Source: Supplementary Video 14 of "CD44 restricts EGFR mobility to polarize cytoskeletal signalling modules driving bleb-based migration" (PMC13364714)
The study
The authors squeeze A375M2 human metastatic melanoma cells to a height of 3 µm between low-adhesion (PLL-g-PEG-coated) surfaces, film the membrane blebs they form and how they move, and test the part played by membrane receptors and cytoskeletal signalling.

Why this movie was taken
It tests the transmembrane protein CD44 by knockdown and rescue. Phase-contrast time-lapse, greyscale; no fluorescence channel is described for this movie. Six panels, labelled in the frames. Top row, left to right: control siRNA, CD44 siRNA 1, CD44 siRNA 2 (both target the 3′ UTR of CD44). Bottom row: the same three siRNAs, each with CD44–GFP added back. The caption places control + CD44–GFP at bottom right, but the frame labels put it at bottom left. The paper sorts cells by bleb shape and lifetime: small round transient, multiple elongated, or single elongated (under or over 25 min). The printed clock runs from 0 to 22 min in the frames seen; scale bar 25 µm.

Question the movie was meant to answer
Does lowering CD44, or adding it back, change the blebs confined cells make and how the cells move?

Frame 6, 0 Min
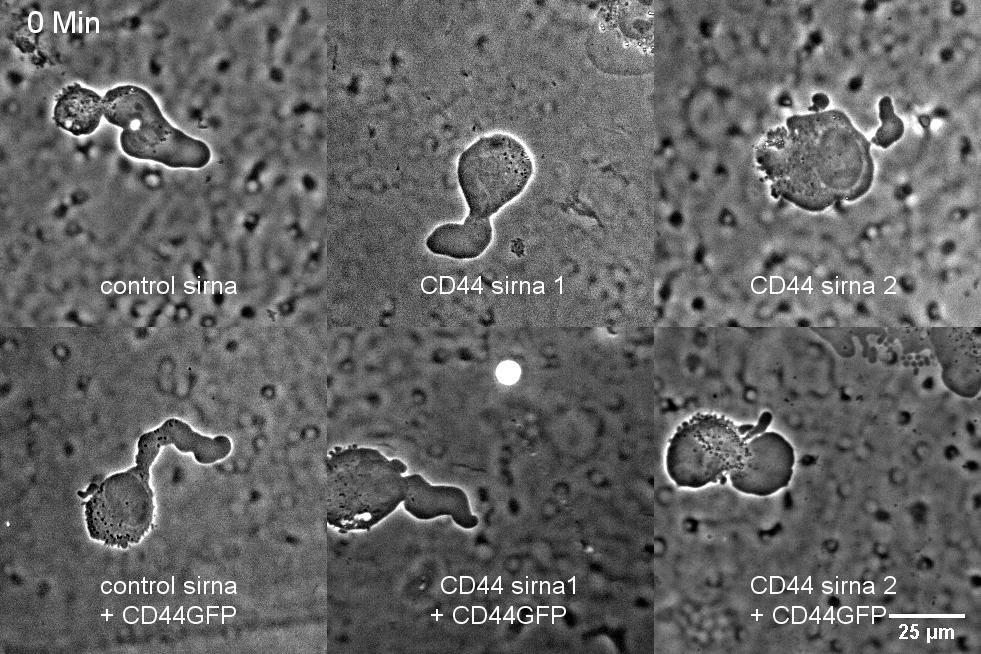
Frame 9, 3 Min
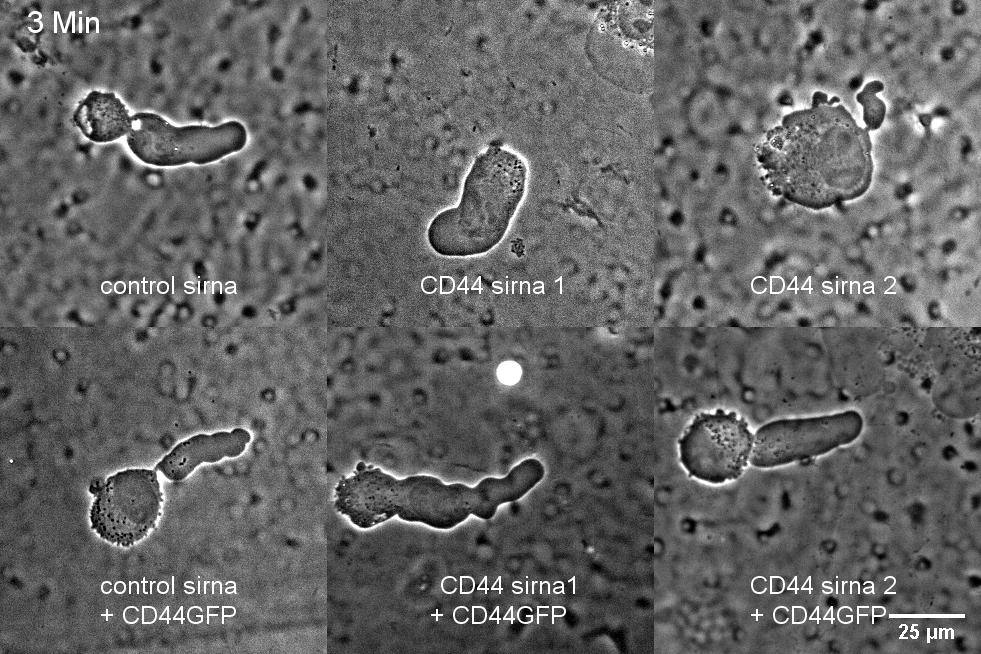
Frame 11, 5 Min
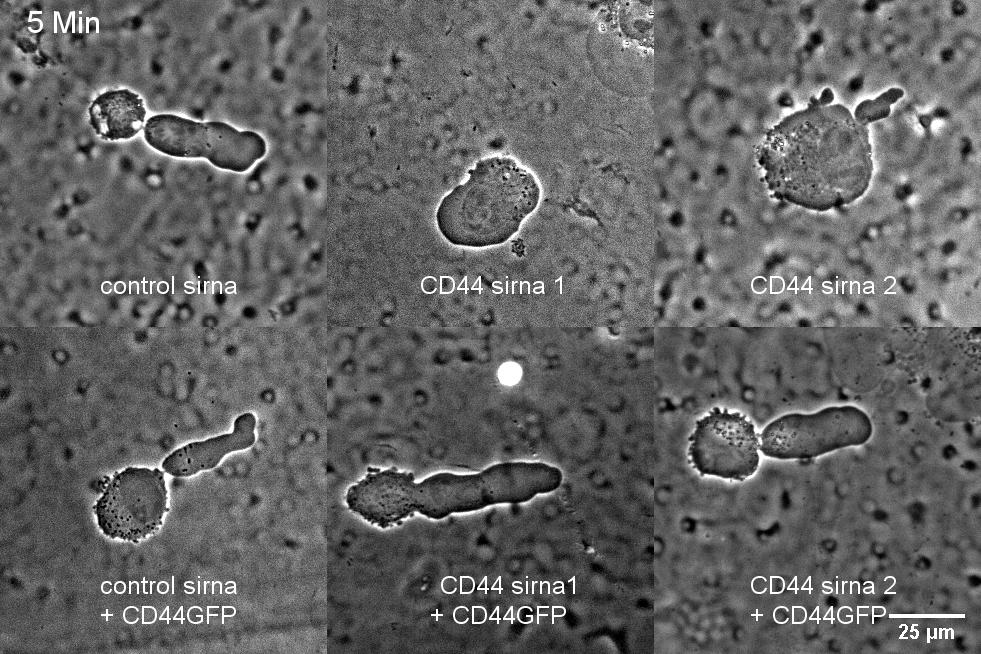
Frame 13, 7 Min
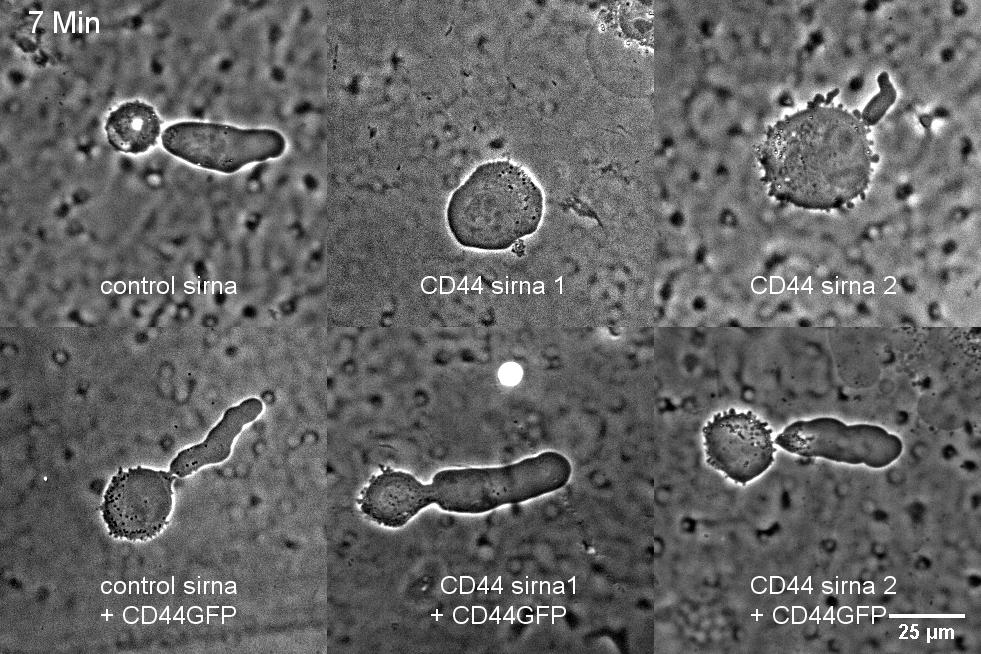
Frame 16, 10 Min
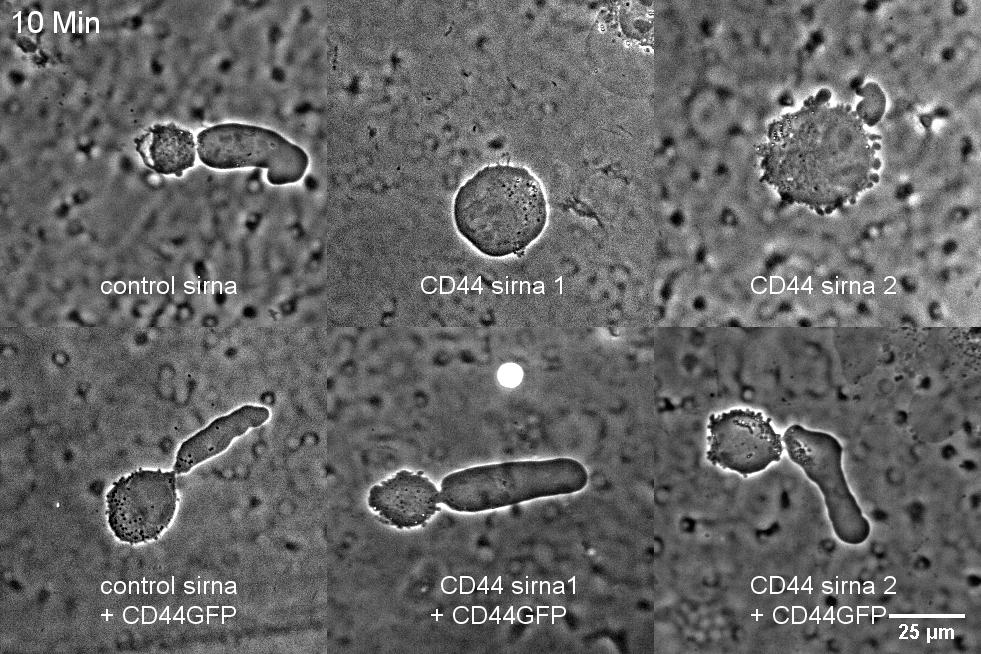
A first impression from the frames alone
CD44 may matter for re-forming the neck after the nucleus passes, more than for growing the bleb. Both cells begin with a necked bleb. In both, the neck opens within about 2-3 min and body contents, probably including the nucleus, enter the bleb. The cells then diverge. The rescue cell makes a new constriction behind that material by about 5-6 min and keeps one bleb. The knockdown cell makes no new neck, merges bleb and body by 5 min, and stays round. The notes describe each event but do not line them up as one shared challenge with two outcomes. Myosin II is known to concentrate at such necks (PMC4522647). Inference: CD44-linked membrane-cortex coupling could help re-assemble that contractile ring, so the knockdown defect would be a failure to stay polarised after nuclear passage. With one cell per condition, chance could explain it.

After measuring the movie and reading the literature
One bleb merged, one kept its neck
One squeezed melanoma cell with lowered CD44 let its large bleb merge back into the body while one cell given CD44 back narrowed its neck again, but the low-CD44 bleb was already not growing and neck opening is also seen in untreated cells, so this pair does not show that CD44 rebuilds the neck.

What could not be tested comes first. The claim needs a nuclear marker, a myosin marker and many cells aligned to the moment the nucleus crosses the neck. None is available here. It rests on 1 knockdown cell and 1 rescue cell.

Confined melanoma cells push out one large bleb joined to the body by a neck. The reader proposed that in both cells the nucleus opened the neck and that only the CD44-GFP cell rebuilt it.

The shape events are real. In the knockdown cell the neck widens from 8.2 to 13.9 um over 2 min and no waist is measured from 3 min; the cell rounds and stays round. In the rescue cell a neck of 11.4 um is lost at 1-2 min, is back at 3 min and narrows to 7.5 um by 10 min. That is earlier than the reader's 5-6 min, and close enough to the old place that it may be the same ring. Widths include halo.

The shared challenge is less secure. Nucleus-like texture lies across the gap in the knockdown cell and in the rear of the rescue bleb; passage is inferred. The blebs also differ in state. The knockdown bleb's edge is static for 3 min, then retracts about 8 um by 9 min, while the rescue tip advances about 13 um in 2 min (by eye). Growth and neck failed together in that cell, so the pair cannot show that CD44 matters more for the neck. Nor can it show that growth failed first; an open neck might drain the bleb.

Other cells cut both ways. For the reader: two more CD44-GFP cells narrow a broad junction within 1-2 min (by eye), making 3 of 3, and a control siRNA cell passes from a funnel to a tight neck. Against: an untreated leader cell opens its neck and does not re-close it before the film ends, an erlotinib cell also absorbs its bleb, by a different route, and CD44-siRNA blebs in the paper's figures still have necks.

The source paper shows these same cells in Fig. 7c and counts the outcome: fewer leader blebs and shorter range after knockdown, rescued by CD44-GFP. It explains this by lost EGFR and Rac polarity and mentions CD44-promoted myosin contractility as a possibility. Myosin at necks is known.

Verdict: the contrast is most likely an example of the published loss and rescue of bleb stability. The neck-specific mechanism is untested and unlikely on this evidence.

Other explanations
1) CD44 is needed to re-form a contractile neck after nuclear passage. For: 0 of 1 knockdown cell against 3 of 3 CD44-GFP cells re-narrowed (2 of the 3 by eye, with no evidence of nuclear passage). Against: no nuclear or myosin marker; the knockdown bleb was not growing; 1 of 1 untreated leader cell also failed to re-close within the film. The siRNA 2 cell keeps making small side blebs (supplied frames), and CD44-siRNA blebs in Fig. 7a and Extended Data Fig. 4F keep necks: against a general neck defect, not against a post-nuclear one. About 0.08.
2) Chance or unequal start as the sole cause: size (802 against at least 954 um2, the rescue body cut by the panel edge), bleb length, stage of bleb cycle. About 0.18; only more cells can separate it from the best explanation.
3) Rear release: the knockdown cell pulls away from a dark spot at its rear, which could have pushed the body into the bleb. Not tested. About 0.04.

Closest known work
PMC13364714 (source, opened): nearest; same cells, loss and rescue of leader blebs; does not align neck opening and re-closure in the passages read. PMC4522647 (opened at neck/nucleus passages): A375 leader blebs generally exclude the nucleus and myosin II concentrates in the neck; no CD44 there. PMC8253594 (opened at neck/nucleus passages): myosin and cofilin-1 at the neck; loss of ADF and cofilin-1 gives long necks and blebs that do not retract, a different defect. PMC4328143 (abstract only): contractility drives a switch to stable-bleb shape. PMC12933115 (abstract only): nuclear envelope rupture in confined melanoma. Four searches run showed no paper on CD44 and neck re-closure. Left as new: only the untested idea of a post-nuclear re-closure step.

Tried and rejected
Halo-fill segmentation failed on most frames, replaced by seeded watershed. Column-wise width of the rescue cell failed and is not used. The idea that neck opening is peculiar to CD44 knockdown: rejected. My first wording, that growth failed before the neck opened, is withdrawn: both are under way from the first interval.

